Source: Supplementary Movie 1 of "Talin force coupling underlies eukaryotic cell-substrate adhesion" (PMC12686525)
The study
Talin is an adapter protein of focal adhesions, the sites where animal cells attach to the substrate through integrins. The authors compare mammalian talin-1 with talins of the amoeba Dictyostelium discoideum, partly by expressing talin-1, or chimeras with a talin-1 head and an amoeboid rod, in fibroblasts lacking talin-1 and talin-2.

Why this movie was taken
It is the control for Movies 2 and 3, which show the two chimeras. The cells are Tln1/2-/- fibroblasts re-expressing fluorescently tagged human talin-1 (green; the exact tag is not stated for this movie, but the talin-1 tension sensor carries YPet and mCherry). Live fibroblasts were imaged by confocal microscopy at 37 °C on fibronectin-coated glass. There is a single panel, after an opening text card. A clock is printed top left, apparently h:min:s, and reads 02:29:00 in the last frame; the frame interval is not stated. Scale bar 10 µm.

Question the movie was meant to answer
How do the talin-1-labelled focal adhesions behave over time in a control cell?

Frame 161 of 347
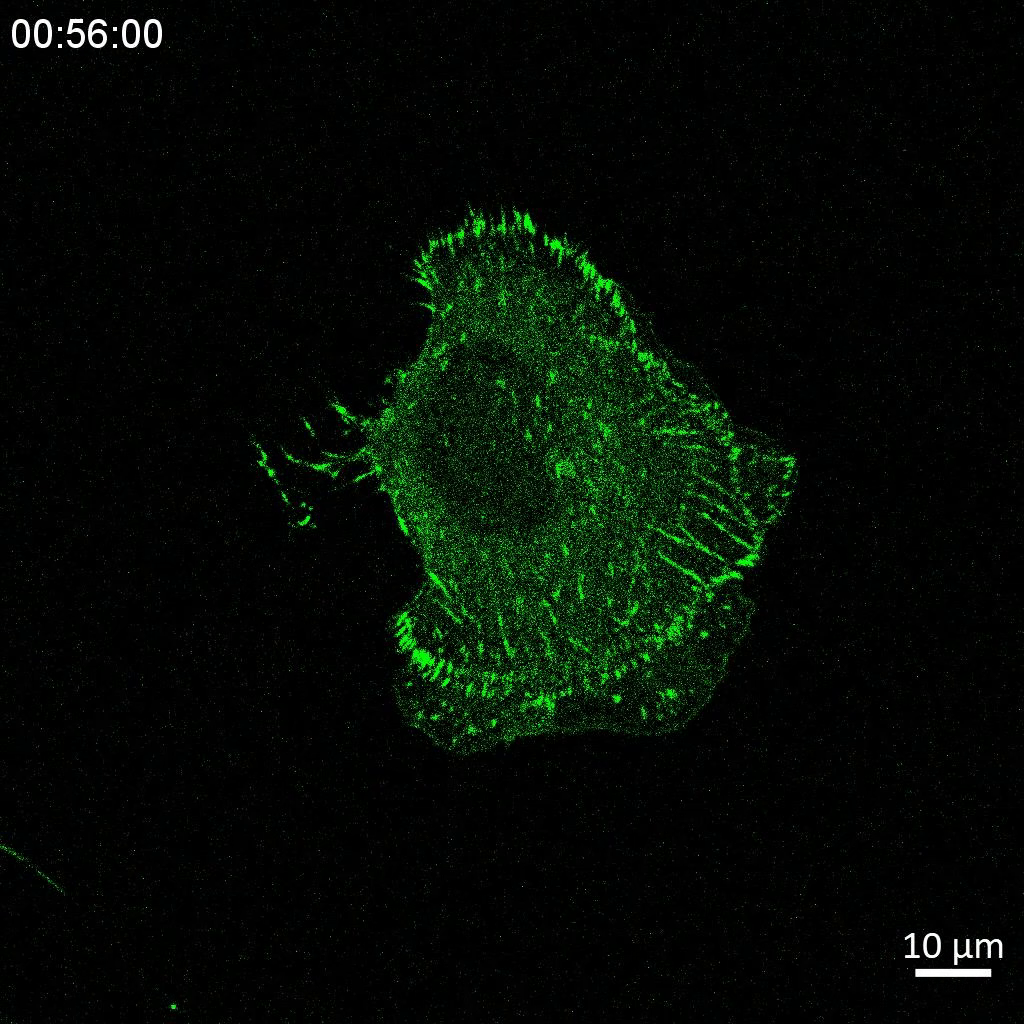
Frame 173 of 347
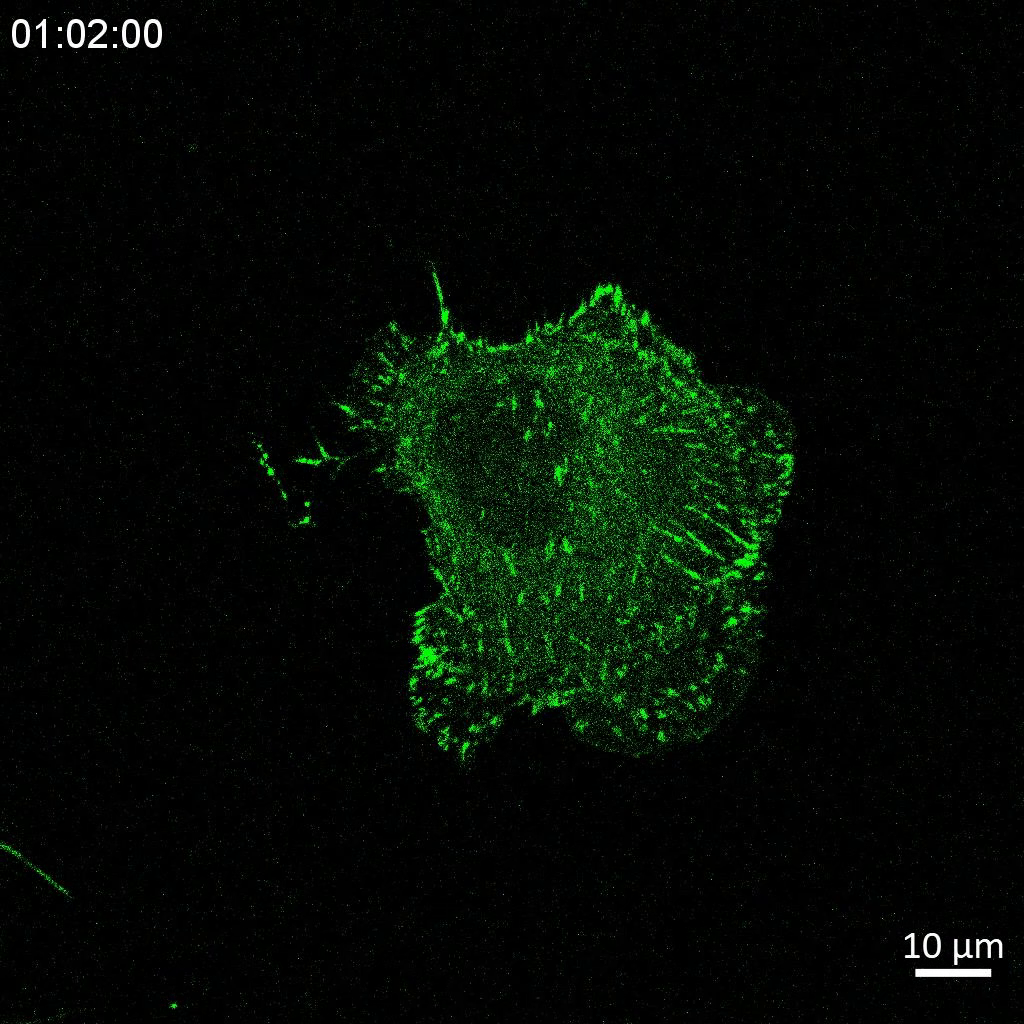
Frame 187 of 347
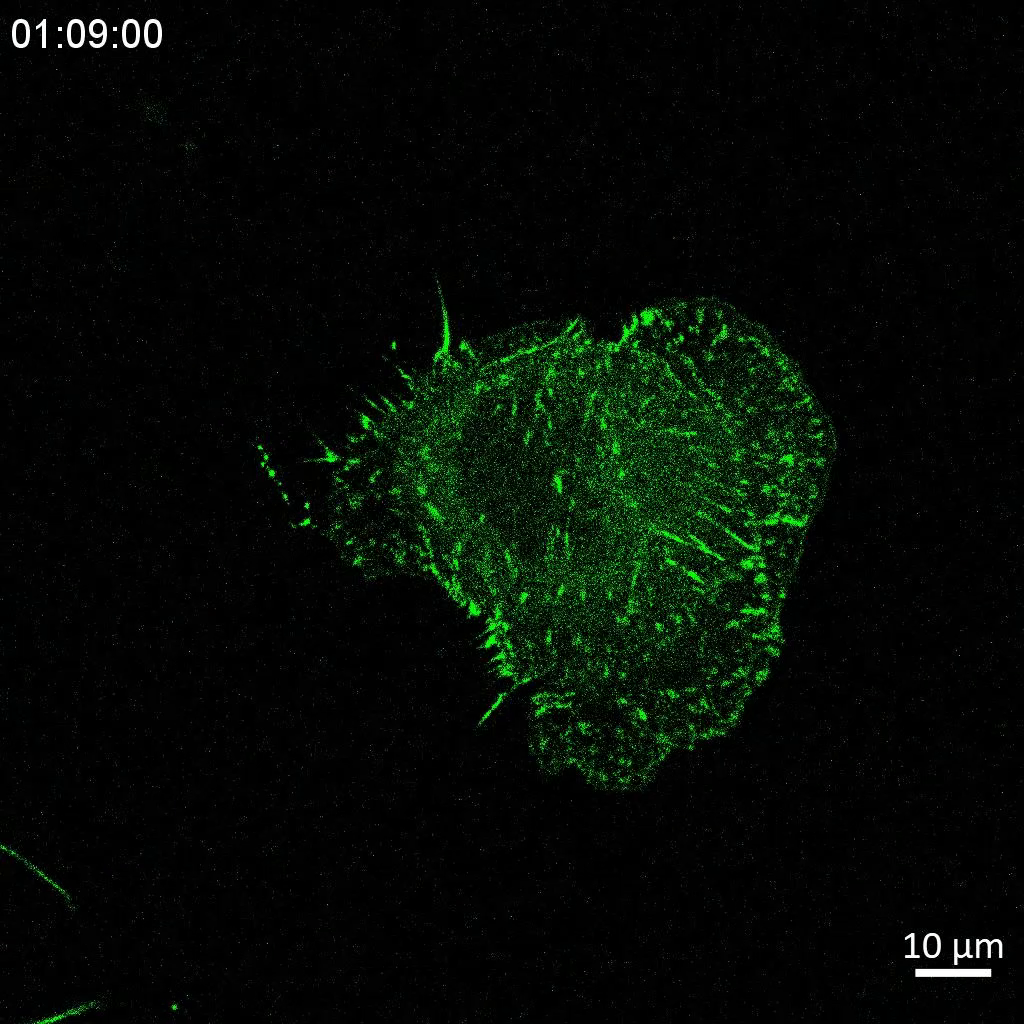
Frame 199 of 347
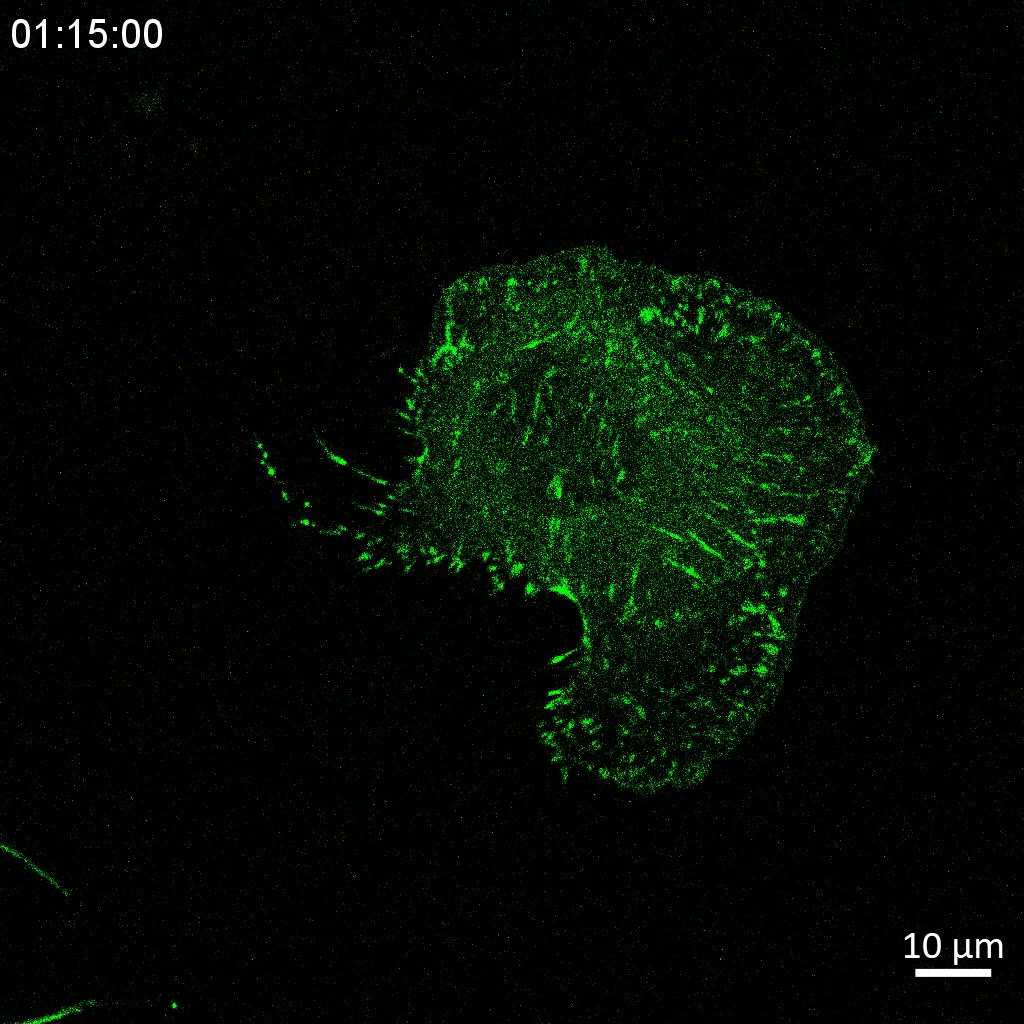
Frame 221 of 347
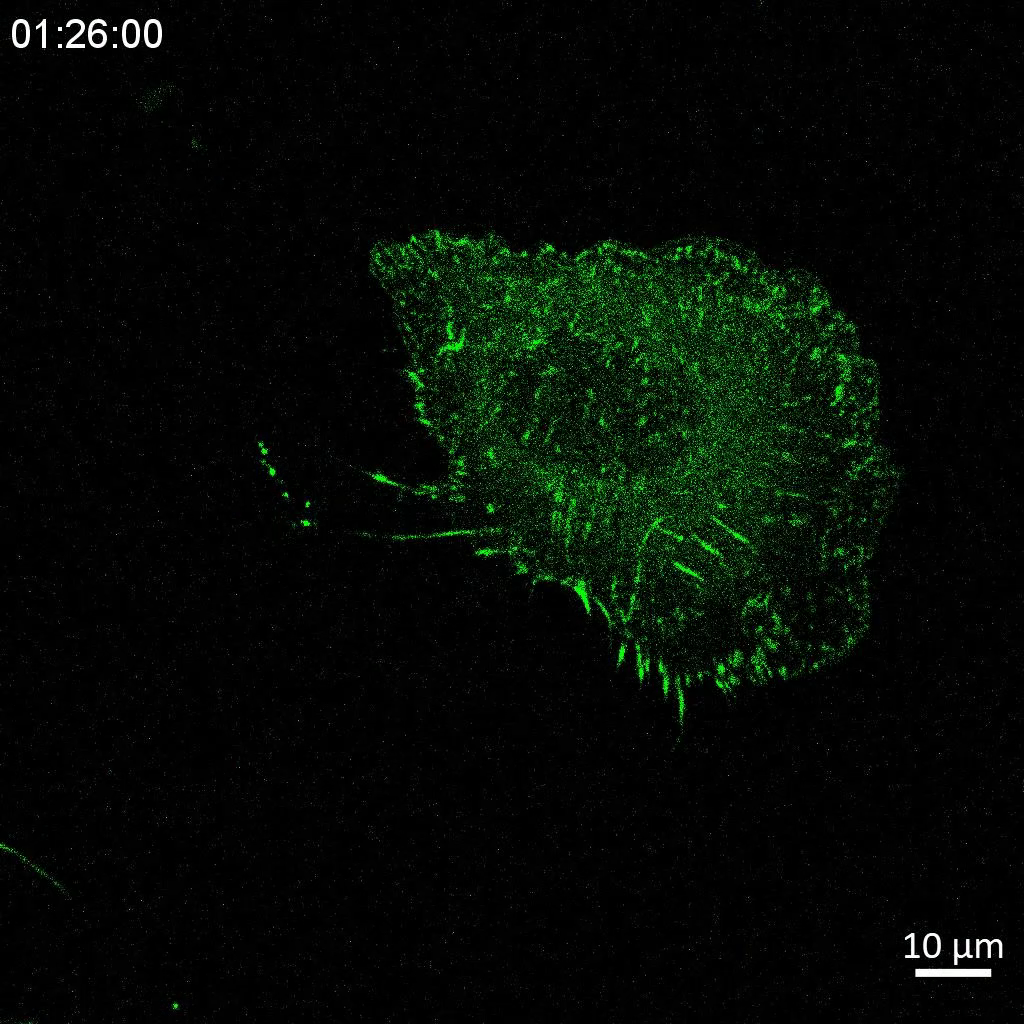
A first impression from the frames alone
Stranded talin-1 breaks into a row of dots that stay put for about 90 minutes outside the cell. Seen: talin-1 streaks left outside the retracted flank resolve into separate dots by 55-56 min. Several dots stay in place until 2:29, while many adhesions inside the cell vanish. Known: on average only about a quarter of plaque area was still occupied after an hour (earlier note). Inference: a retraction fibre may have beaded or broken, leaving integrin-talin remnants in sealed membrane without actomyosin, calpain or endocytic turnover. A relation to migrasomes is possible. A small isolated dot far from the cell is also fixed for most of the movie and could be a similar relic or debris.

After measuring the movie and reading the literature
Retracting cell leaves long-lived beads of adhesion protein
In one of four filmed retractions of a single fibroblast, the outermost attachment sites stayed behind as a row of talin beads that lasted about 90 minutes outside the cell, and two of the beads slid together and merged.

Two things should come first. The deciding tests (membrane and integrin labels, bleaching of single beads) cannot be done on these files. And the event is not the rule: this cell retracted at four places, and a bright row was left at one. At the top and lower left the talin fibres were drawn back in; the lower right left a single faint dot.

At the left flank, the outermost adhesions stayed in place when the edge withdrew at about 50 min. They begin as streaks at the cell edge and are joined by thin fibres; the last visible link to the lower remnants is present at 55 min and gone at 56 min. Between 54 and 60 min most streaks resolve into beads near the resolution limit, irregularly 1.6-3.8 um apart. Six main beads last to the end, most holding position within about 0.1 um once drift is removed. Only 20 of 215 other adhesions overlapped bright signal at the end, near the 6-14 expected by chance.

The row's signal fell to 0.66 and that of an isolated dot to 0.70. This fits bleaching of a fixed pool, but single beads ranged from 0.50 to 0.86 and the isolated dot is of unknown nature.

The first reader's wording needs a change: one bead slid nearly 2 um along the row and merged with the end bead at 113-114 min, with the pair's signal roughly kept. Motion along the axis and fusion suggest a thin fluid tube, but a talin condensate would also fuse. Gaps late in the movie are at, or barely above, background except one unresolved pair, which does not settle it.

Similar dots surround the chTalB cell of Movie 3; 26 of 37 in one area matched at 125 min, against a chance of about 2-3. Their birth was not filmed. Movie 2 has only a few faint dots.

The paper prints the chTalB dots in Fig. 2d and Supplementary Fig. 3c without comment and does not describe the Tln1 row in the text or review passages found. Fibroblasts are known to leave stable, occasionally pearled tracks from retraction fibres, and broken fibres pearl into beads. What remains new is the cargo, since migrasomes were reported without paxillin, vinculin and zyxin, and one fusion event. My search covered open papers only. I rate it a new case of a known kind.

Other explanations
1) Migrasomes, 10-15%: beads condense from streaks and stay near the resolution limit; published migrasomes lacked paxillin, vinculin and zyxin (talin not named in the passages read). A talin-poor swelling would be invisible. 2) Integrin-talin plaque or talin condensate without sealed membrane, about 25%: also explains rounding and fusion; talin outside a membrane might be expected to disperse (inference). 3) Still tethered and exchanging, about 10%: no link to the cell seen in 7-image averages and D-E gap at background, but a talin-poor tether is not excluded. 4) Debris or autofluorescence: excluded for the row, whose birth is seen; open for the isolated dot and for movie 3 beads whose birth was not filmed. 5) Compression, repeated frames or drift: checked and excluded as the cause.

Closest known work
Nearest opened: PMC10431708 (passages): migrating fibroblasts leave tracks from retraction fibres, stable for days, occasionally pearled, anchored by integrin beta5. Same: fibroblast, retraction fibres, stable and sometimes beaded remnants. Differs: tracks had beta5 but not beta1/beta3; talin as track cargo not found in passages read. PMC7617726 (review, passages): broken retraction fibres pearl into connected beads (retractosomes, 50-250 nm). Same: break then beads. Differs: talin not found there. PMC5674152 (passages): alpha5beta1 puncta on migrasomes, lifetime about 200 min, without paxillin, vinculin or zyxin; it also notes EGTA-left cell feet contain integrins but not adhesion components. Differs: talin is retained here. PMC11166923 (abstract only): liquid-like talin condensates on PIP2 membranes in vitro. PMC10397319 (abstract only): PIP2-Rab35-integrin at migrasome sites. Left as new: talin itself present in such remnants for about 90 min, and one bead fusion.

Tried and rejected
One global shift for movie 3 dots gave only 4 matches; stepwise drift correction was needed. Apparent 1.39-fold brightening of bead A was a neighbour sliding in. Apparent bead mobility was mostly shared drift. Whole-cell signal was not used as a bleach standard because shape and expression change. A search for lasting beads at the cell's other three retractions found one faint dot only, so the idea that every retraction leaves beads was dropped. The claim that persistence is independent of the mammalian talin rod was dropped: one cell each, and movie 3 births were not filmed.

